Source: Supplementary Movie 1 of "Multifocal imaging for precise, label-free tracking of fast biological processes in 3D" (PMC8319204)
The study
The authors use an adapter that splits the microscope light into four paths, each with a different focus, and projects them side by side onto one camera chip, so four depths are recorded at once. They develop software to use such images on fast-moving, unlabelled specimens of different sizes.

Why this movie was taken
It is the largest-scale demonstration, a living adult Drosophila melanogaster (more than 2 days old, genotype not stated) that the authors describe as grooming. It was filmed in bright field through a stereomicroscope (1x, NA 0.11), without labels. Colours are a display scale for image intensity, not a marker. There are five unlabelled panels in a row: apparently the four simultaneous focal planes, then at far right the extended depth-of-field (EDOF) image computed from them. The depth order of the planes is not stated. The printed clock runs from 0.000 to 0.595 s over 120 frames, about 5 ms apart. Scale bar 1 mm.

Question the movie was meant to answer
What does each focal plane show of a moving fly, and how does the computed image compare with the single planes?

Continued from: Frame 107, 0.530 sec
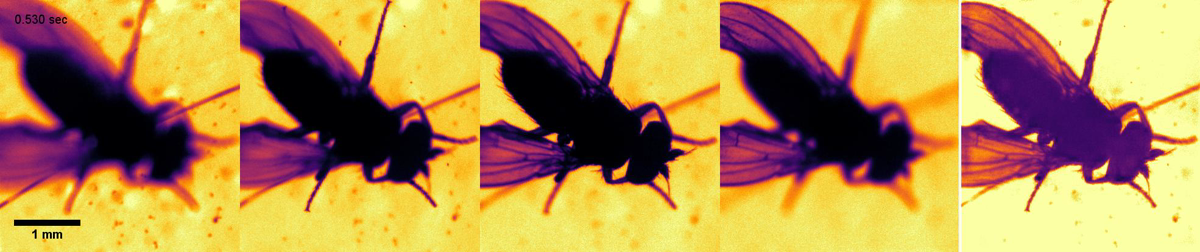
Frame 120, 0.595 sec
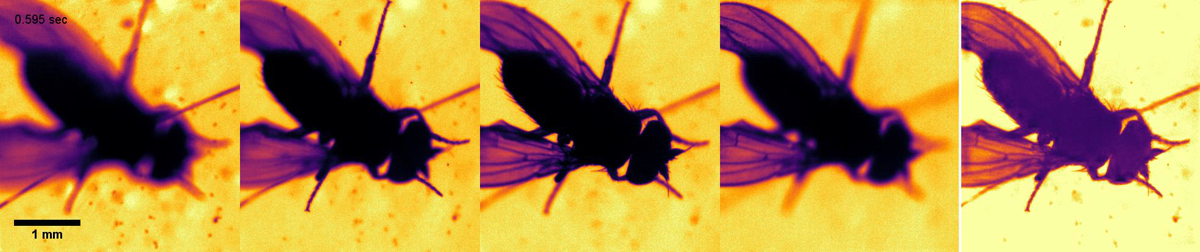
The fly finishes recovery and begins what is probably another head sweep, so slowly that it could still be a hold. The foreleg whose knee overlaps the straight propping leg continues out until about 0.540 s, then reverses. Both knees then creep forward roughly 0.1 mm, shrinking the gaps beside the head, and the tarsal tips converge from about 1.15 to 0.9 mm. Most of that closing comes from the opposite tarsus, which slides inward along the head's edge.

The antennae shift little, so the legs move against a nearly steady head. Thoracic and coxal muscles probably advance both legs while their bristles and strain sensors regulate pressure, as I proposed for the earlier slow strokes; contact remains hidden. The recording ends before another meeting, so it supports sweeps alternating with rubs of variable duration but gives no steady rhythm. The thorax and propping legs stay braced throughout. The EDOF image shows limbs from different depths together, whereas the single planes retain the depth cues needed to judge possible contact.

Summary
Fly grooming relies on mechanosensory bristles, motor circuits in the brain and ventral nerve cord, and antagonistic leg muscles. In other studies, flies alternate head sweeps, with the forelegs moving together, and rubs, with the forelegs moving in opposition, at 5-7 movements per second (PMC8694699). Here the forelegs moved while the thorax and propping legs stayed braced. The recording opened with a rub: the forelegs lay crossed, slid past each other at about 0.040 s, uncrossed, and withdrew beside the head by 0.085 s. A slow inward movement became a near-still hold until about 0.240 s, then each leg swung out and back separately (0.255-0.295 s). A probable sweep (0.325-0.350 s) led to a brief clap (0.375-0.380 s) and a wide opening by 0.400 s. Another probable sweep (0.425-0.450 s) led to a longer meeting (about 0.455-0.495 s), release, recovery, and a slow advance or hold until 0.595 s. The head moved repeatedly, sometimes against the expected push of a leg. Muscle and circuit roles are inferred, and leg-head contact was never proven. Three unequally spaced meetings give no steady rhythm.

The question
The movie answers the visual comparison clearly, but depth only partly. At 0.000 s, the first plane sharpens specks probably on the substrate and the outer part of a splayed leg. The second and third sharpen the forelegs, the third also body bristles and wing veins. The fourth keeps wing veins but blurs most legs. The EDOF image joins specks, legs and veins in one view, so whole limbs can be followed (0.280, 0.440, 0.595 s). It removes the focus cues that separate overlap from possible contact, cannot reveal legs behind the opaque body, and retains motion smear in a fast tarsus (0.390 s). Even in the single planes, the crossed tibiae at 0.035 s look sharp in both the second and third, so which leg lies nearer is not resolved by eye. Plane order is unstated, so absolute heights remain unknown.

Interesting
1. The three meetings differed. In the first the forelegs were crossed and slid past each other, the second was a 5-10 ms clap, and in the third the tarsi stayed together about 40 ms, probably side by side. All ended in rapid separation. Bristle feedback may set the form and duration of a rub. The difference is clear; the cause is speculative. Test by dusting flies or silencing bristle neurons, and measuring many meetings.

2. The forelegs switched between opposed crossing (0.010-0.045 s), staggered movement (0.255-0.295 s) and near-matched advance (0.440-0.455 s). In other studies, left and right legs move in antiphase in rubs and in phase in sweeps (PMC12844901). Each leg may have its own pattern generator with adjustable coupling. I am confident of the timing, less so of the mechanism. Test by tracking joints in 3D while recording or silencing leg motor or commissural neurons.

3. The head moved with the legs, including toward the incoming partner leg at about 0.420 s and against the shifting leg overlap by 0.480 s. Neck muscles may present the head to the legs. I am moderately confident the turns are partly active, since drag by the other leg remains possible. Test by silencing neck motor neurons or removing forelegs, then looking for remaining head turns.

